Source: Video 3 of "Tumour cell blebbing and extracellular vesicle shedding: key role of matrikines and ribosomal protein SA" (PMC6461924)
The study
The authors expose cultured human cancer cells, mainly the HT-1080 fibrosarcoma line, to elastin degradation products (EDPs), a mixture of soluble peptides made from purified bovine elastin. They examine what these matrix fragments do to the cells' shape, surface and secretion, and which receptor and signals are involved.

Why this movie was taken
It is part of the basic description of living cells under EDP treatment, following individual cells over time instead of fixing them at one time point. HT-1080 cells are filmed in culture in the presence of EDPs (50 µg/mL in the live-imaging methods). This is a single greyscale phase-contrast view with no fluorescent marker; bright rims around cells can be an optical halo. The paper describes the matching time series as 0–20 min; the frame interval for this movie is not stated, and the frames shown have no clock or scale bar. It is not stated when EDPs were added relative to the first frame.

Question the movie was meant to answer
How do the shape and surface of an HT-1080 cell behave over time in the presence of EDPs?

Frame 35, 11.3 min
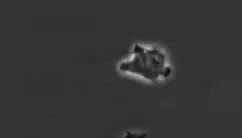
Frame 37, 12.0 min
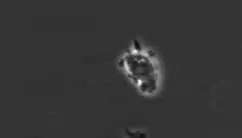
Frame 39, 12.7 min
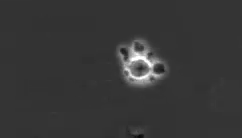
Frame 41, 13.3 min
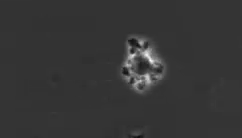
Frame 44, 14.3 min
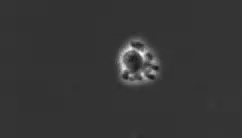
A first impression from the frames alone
One surface site stays fixed in place through rounding and blebbing, then becomes the new leading edge. Seen in the frames: a dark body occupies nearly the same place relative to the substrate in every contact-sheet frame from 11.3 to 16.3 min. It is a wedge, then a lobe, a mass, a flat row with a spike and a knob cluster, while the core shifts back and forth and knobs elsewhere come and go. From 17.0 min the dark-edged, ruffled arc forms there, and by 18.7 min it is the broad front of a cell whose axis has turned well away from the original arm. Established: blebs usually form at weak cortex-membrane attachment, and adhesions can outlast rounding. Inference: a small surviving adhesion or lasting cortical defect may carry polarity through a phase that otherwise looks unpolarised, so the new axis may not be chosen at random on recovery. One cell and one recovery make coincidence a real alternative.

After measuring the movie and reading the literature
Bleb clusters stay put but don't set direction
While a rounded tumour cell bubbled for about four minutes its bubbles kept returning at a few fixed places, but counting other cells treated the same way gave no sign that the busiest place becomes the new front.

The adhesion test this idea needs cannot be run, because the movie has no marker, and the front test that can be run came out against it. In Video C, near-round cells that later elongated moved toward their strongest bleb site in 3 of 9 cases, about what chance gives. Video D adds 0 of 1. Movie 3 is the 1 of 1 that suggested the idea. In all, 4 of 11.

What does hold is the persistence. The movie follows one HT-1080 cell that pulls in a long arm, rounds up, blebs for about four minutes and spreads again. Dark knob material sits at the upper pole in every frame from 35 to 56. It moves less than the cell core and is steadier against the dish than against the core, and background specks are nearly still. Individual knobs change shape every 20 s, so what persists is a place where blebs recur, not one bleb. The place begins as a corner left by the retracting cell, which suggests, without proving, a surviving attachment.

It is not a single place. Two weaker ones, lower left and lower right, also recur, and the tail later forms on the lower-right side. When spreading begins, area is gained first on the left and lower right. A ruffled edge overlies the upper site by frames 56-57, but real advance comes in frames 57-61 and points 26-39 degrees away.

Persistent bleb direction is common in Video C, 39 of 55 tracked objects, though automatic tracking and slight cell elongation may inflate this. The bleb axis also lies close to the later long axis in 9 of 12 cells, better than shuffled pairs. But the faint elongation already present predicts that axis just as well, so memory carried by bleb sites is not shown.

The source paper shows this cell in Fig. 1h as evidence of reversibility and stresses that blebs vanish as others form elsewhere. Shape memory through rounding is established for mitosis; interphase cells detached with Accutase leave fibres whose tips slide; in HT1080, vimentin asymmetry can bias blebbing to one edge.

My judgement: recurrent bleb places are real in this cell and likely in many EDP-treated cells of one other field; their cause is unseen; instruction of the new front is not supported. An adhesion marker and curated recoveries would be needed to go further.

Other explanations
(1) Persistent sites set the axis but not the end. FOR: in Video C the bleb axis lay within 30 deg of the later long axis in 9 of 12 near-round cells (chance 4); median 21.5 deg against 43.7 deg shuffled, p = 0.0115; Video D agrees. AGAINST: the slight elongation already present predicts the later axis equally well (median 18.2 deg; 6.2 against 16.1 deg in the looser set of 19), so blebs add nothing demonstrable. About 10%.
(2) The strongest site instructs the new front (the first reader's idea). AGAINST: counts above. About 5%.
(3) Local cortical or vimentin asymmetry without substrate contact. FOR: HT1080 blebbing is biased to vimentin-poor edges (PMC10778383). AGAINST: in movie 3 the site is steadier against the dish than against the core, but the core moves only a few pixels. About 15%.
(4) Stuck debris, drift or codec artefact. AGAINST: the object changes shape and merges with the cell; specks are still; no frozen frames during the event. About 5%.

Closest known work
Nearest: PMC7614879 (opened). Mitotic cells keep retraction fibres as a memory of interphase shape and daughters re-spread along them; oncogenic Ras severs them. Same: attachments outlast rounding. Different: mitosis, MCF10A; here a non-dividing EDP-treated HT-1080 cell without markers. Left as new: only the description that blebs recur at substrate-fixed places during reversible EDP rounding.
PMC10165398 (opened): interphase HeLa cells rounding on Accutase leave retraction fibres whose tips slide, unlike in mitosis. Same: interphase rounding with residual fibres. Different: enzymatic detachment, blebbing avoided.
PMC10778383 (opened): HT1080 blebbing is biased by vimentin distribution, and lamellipodia return after CK-666 washout. Same: line, polarised and reversible blebbing. Different: no substrate-fixed sites or front test in the passages read.
PMC5532237 (not opened; abstract opening): geometry predicts bleb sites in Dictyostelium; a lead only.

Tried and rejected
Single-site reading: rejected. 'Strongest site becomes front': tested in Video C and D, not supported. Axis memory: significant against shuffling but not beyond prior shape. First rotation test was faulty because it included the core (its outputs p = 1.0 and 0.03-0.05); replaced in a check. First Video C test took windows at aspect ratio about 1.4 and so was trivially axis-biased (10 of 11 within 30 deg); a check tightened it. Drift: rejected. Adhesion test: cannot be run, no marker. Searches found no direct match, in open titles and abstracts only.

